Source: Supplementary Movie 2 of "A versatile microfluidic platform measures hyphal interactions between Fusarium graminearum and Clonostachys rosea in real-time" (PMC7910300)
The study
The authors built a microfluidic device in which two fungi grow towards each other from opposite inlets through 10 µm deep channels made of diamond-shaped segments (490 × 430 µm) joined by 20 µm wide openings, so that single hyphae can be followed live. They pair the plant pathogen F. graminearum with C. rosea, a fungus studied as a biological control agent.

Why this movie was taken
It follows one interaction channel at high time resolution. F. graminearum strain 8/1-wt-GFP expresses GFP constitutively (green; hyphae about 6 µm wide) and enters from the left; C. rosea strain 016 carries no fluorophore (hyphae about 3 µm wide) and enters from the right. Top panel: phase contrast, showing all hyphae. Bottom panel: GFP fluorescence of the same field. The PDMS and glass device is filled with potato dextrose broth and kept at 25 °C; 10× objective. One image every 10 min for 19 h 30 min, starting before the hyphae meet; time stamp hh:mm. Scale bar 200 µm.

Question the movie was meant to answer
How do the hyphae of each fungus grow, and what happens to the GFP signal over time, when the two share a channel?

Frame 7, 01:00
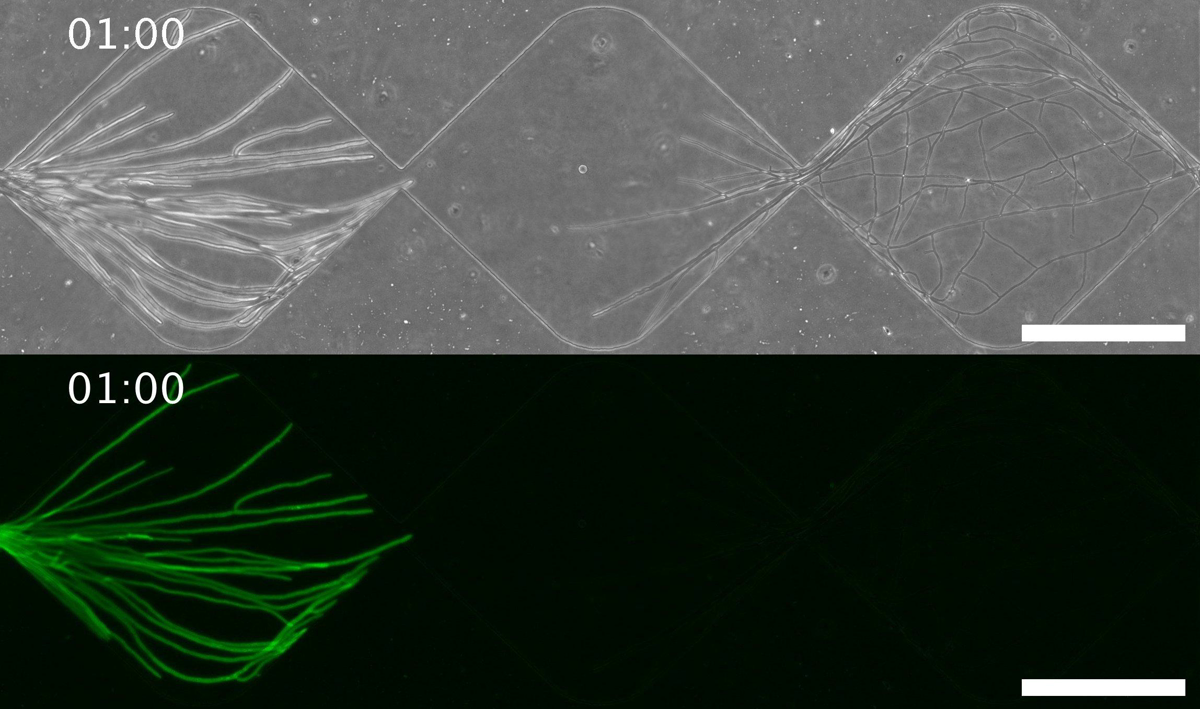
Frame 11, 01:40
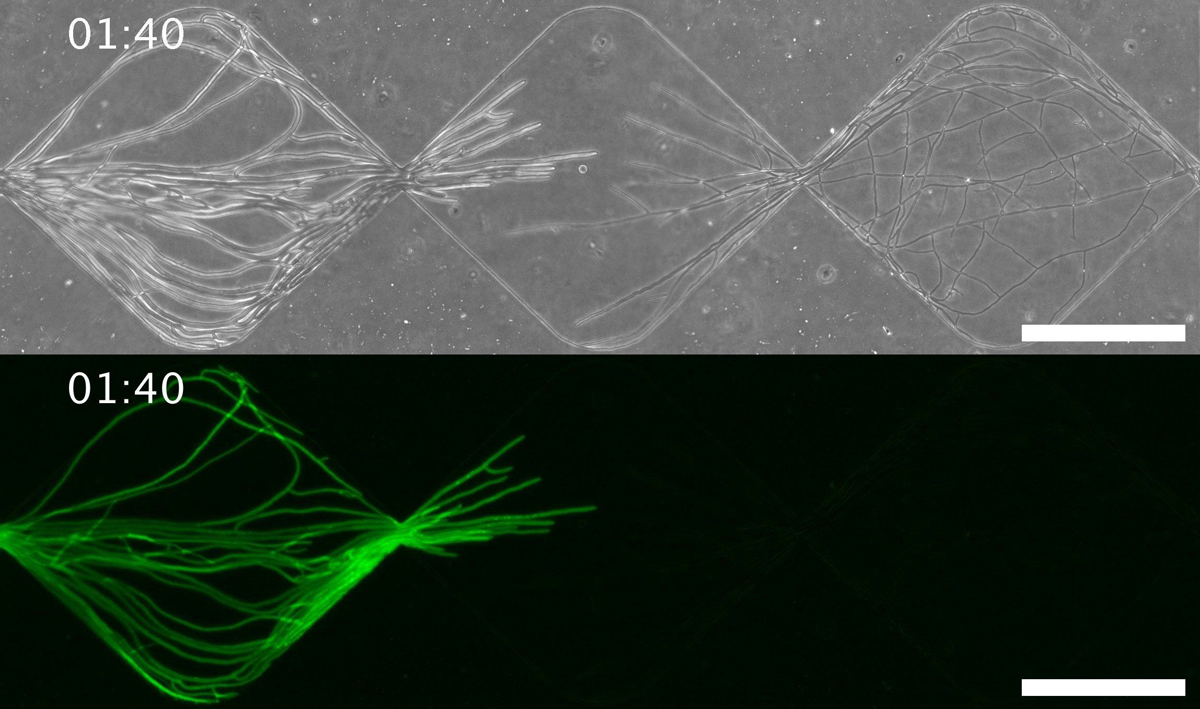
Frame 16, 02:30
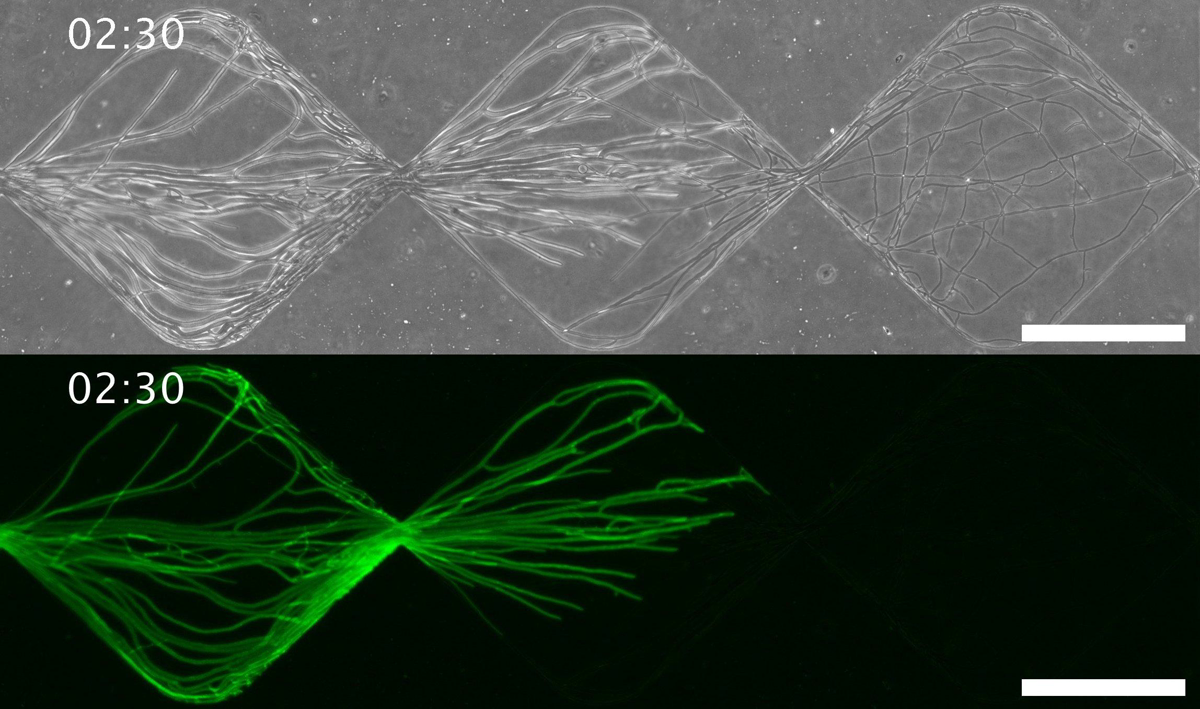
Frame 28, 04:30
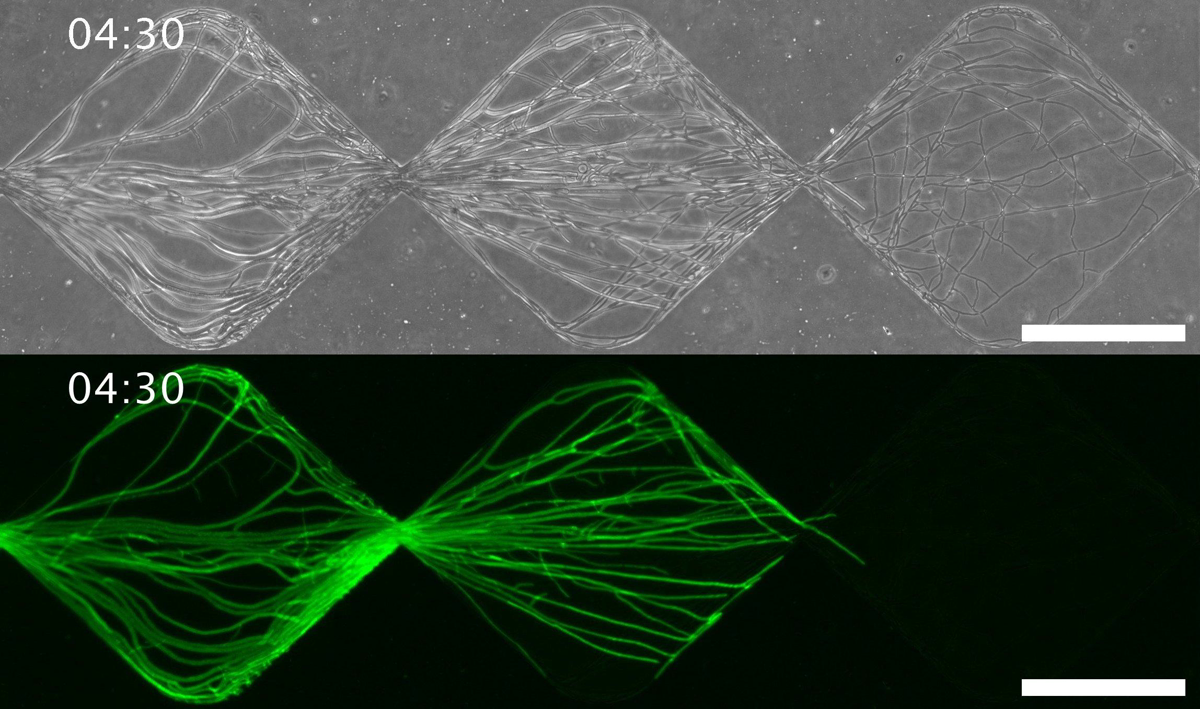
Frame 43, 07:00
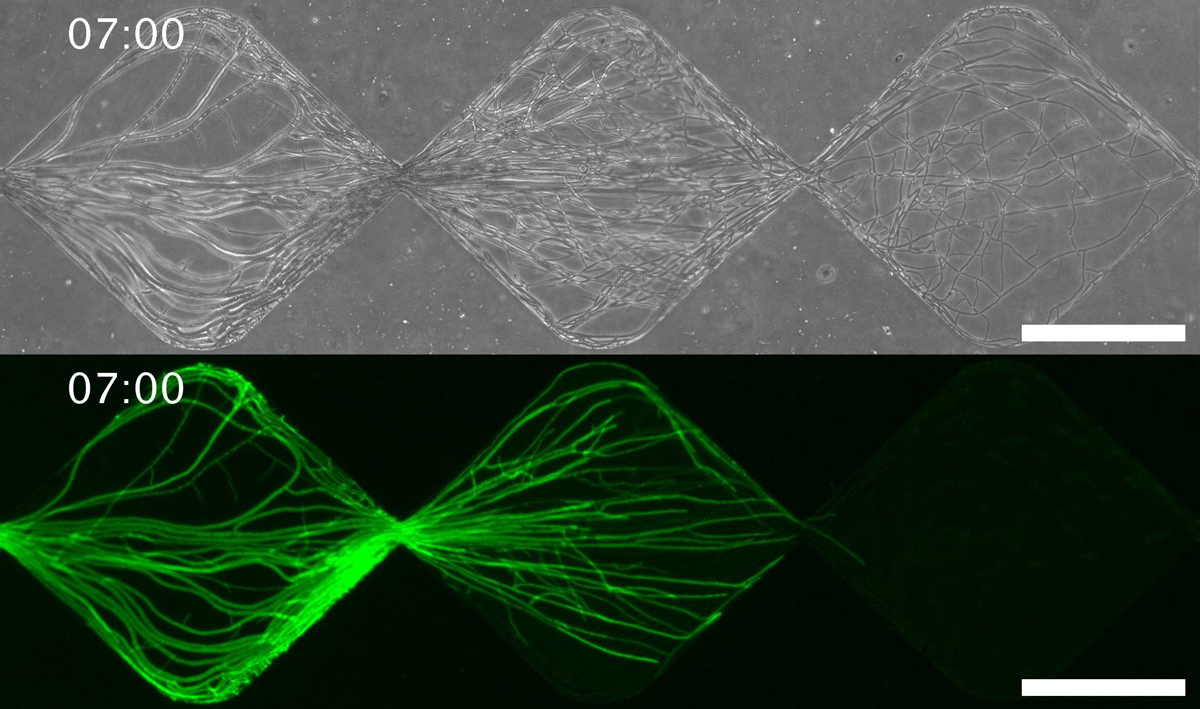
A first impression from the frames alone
The Fusarium front arrests within about half an hour, before the pioneer visibly touches the hypha ahead or loses GFP. Seen: the front advances at up to about 6 µm/min until about 02:30. By about 03:50 most tips have stopped, including tips in open space, along walls and beyond the far opening. Stalled hyphae stay GFP-filled, and the pioneer stops about 10 µm short of the Clonostachys hypha ahead of it. The first visible crossing and the GFP decline follow about an hour later. Inference: inhibition of growth and emptying of cells may be separate steps, with a shared diffusible cause (metabolite, pH, oxygen or nutrient depletion) for the first. Walls, crowding and earlier contacts along the hyphal flanks behind the tips remain alternatives.

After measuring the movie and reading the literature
Fusarium tips stall before each hypha fades
In one channel, all 7 Fusarium tips that could be traced near the Clonostachys front stopped 30–140 minutes before their own hypha lost a tenth of its green fluorescence, but this came after an hour or more of hyphae crossing, and faint green signal was already building up in the broth while tips were stalling.

The tests that would decide the cause could not be run: no front hypha is free of Clonostachys, there is no conditioned broth, and no time-matched Fusarium-only channel. One new measurement went against the finding: signal in the broth of the far segment begins to rise at about 03:20, while tips are still stalling. So the order 'first arrest, an hour later emptying' does not hold cleanly for the channel as a whole. Whether that signal is leaked GFP was not tested.

What holds is narrower. The front runs at 5–6 µm/min and passes the first 20 µm opening without delay. Fusarium hyphae overlap Clonostachys from about 02:00. The front then slows, hangs at the second opening, sends two hyphae through, and is fixed from 04:00. Resolvable growing pieces in the distal half of the segment fall from 17 at 02:50 to 4 at 03:30 and 1 at 04:00. The stall is graded and incomplete: one branch in the same zone grew about 110 µm between 04:00 and 04:30, and a wall hypha and laterals went on to about 06:30.

Of nine traced tips, seven were usable. In 7 of 7 the tip stopped before its own hypha lost 10% of its GFP, by 30–140 min; three of the lags are only three or four frames. GFP reached half at 06:00–06:40 in five of seven, regardless of when the tip had stopped. The pioneer drew back 5 µm as it stopped; the other six did not.

'Before touching the hypha ahead' is right for the pioneer, with a gap of about 14 µm. 'Before contact' is not: it had crossed a Clonostachys hypha at 03:30.

The cause is untested. A diffusible product and contact upstream of the tip are about equally likely. Filtrate inhibition is known for other C. rosea strains, and contact-free arrest is known in reversed roles in Trichoderma. General depletion is unlikely, since Clonostachys kept growing in the same broth. Walls and crowding account for some stops.

The paper states that Fusarium stopped two hours after first contact in this movie, and Fig. 3b–c shows the stopped, bright pioneer and its later fall. Fig. 4b shows channel signal rising from about 04:00. What is added is per-tip timing in seven tips of one channel and the exceptions. Neither other movie can test repetition.

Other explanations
1) Contact or attack upstream of the tip, one injury (about 40%). For: overlaps from 02:00, the pioneer's crossing at 03:30, broth signal rising during the stall. Against: hyphae kept growing over an hour after overlaps began; overlap in a 10 µm channel is not proven touch.
2) Diffusible antifungal product (about 40%). For: the pioneer stops short of the hypha ahead; culture filtrate of another C. rosea strain inhibits F. graminearum. Against: a new tip grew 3 µm/min in the same zone at 04:00–04:30. Needs a contact-free hypha or conditioned broth; neither exists here.
3) Walls and crowding (about 15% as main cause). For: tips ending on walls; visible new area also fell in segment 1 as tips left it. Against: pioneer and one open tip stopped in free space; no delay at the first opening.
4) Nutrient or oxygen depletion (about 5%). Against: Clonostachys and young Fusarium branches kept growing; Fusarium control channels grew on over 24–72 h.
5) Artefact: drift, bleaching (under 3%) for the stop, seen in GFP and phase. For the GFP lag, crossing hyphae and dim signal could shift single values by a few frames.

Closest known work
Nearest: PMC7910300 (source; opened). Same: the arrest, and in Fig. 3b–c a stopped hypha whose GFP falls later. Left as new: per-tip timing in 7 tips, the exceptions, and one retraction.
PMC5999785 (opened, passages): spent medium of C. rosea ACM941 inhibits F. graminearum, and it cites the same for IK726; plates, no hyphal timing.
PMC10291803 (opened, passages): C. rosea extracts against F. graminearum; no hyphal imaging.
PMC8148604 (opened, passages): live tip arrest before contact within about 1 mm, but the Trichoderma mycoparasite arrests, not its prey.
PMC9225460 (opened; matched passages were references only): C. rosea and Botrytis, GFP in the mycoparasite; no prey-tip timing found.
PMC12884456 (abstract only): drug-induced hyphal arrest in under 15 min and, with another drug, lytic effects after hours; different fungi and agents.

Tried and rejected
Tests the claim needs that could not be run: a contact-free hypha, Clonostachys-conditioned broth, a time-matched Fusarium-only channel at 10 min, tip speed against distance to Clonostachys (it cannot be segmented among bright Fusarium), and replicate channels. GFP area as an arrest readout was set aside: it also falls in segment 1 after tips leave. Retraction as a general feature was rejected: 1 of 7. My earlier 'about 50 min' lag was when the pioneer's shaft signal first begins to fall; 10% loss is at 80 min. Dropped traces: low300, late240 and mouth_18 after frame 21, crossed by other GFP. Drift and repeated frames were checked and rejected.

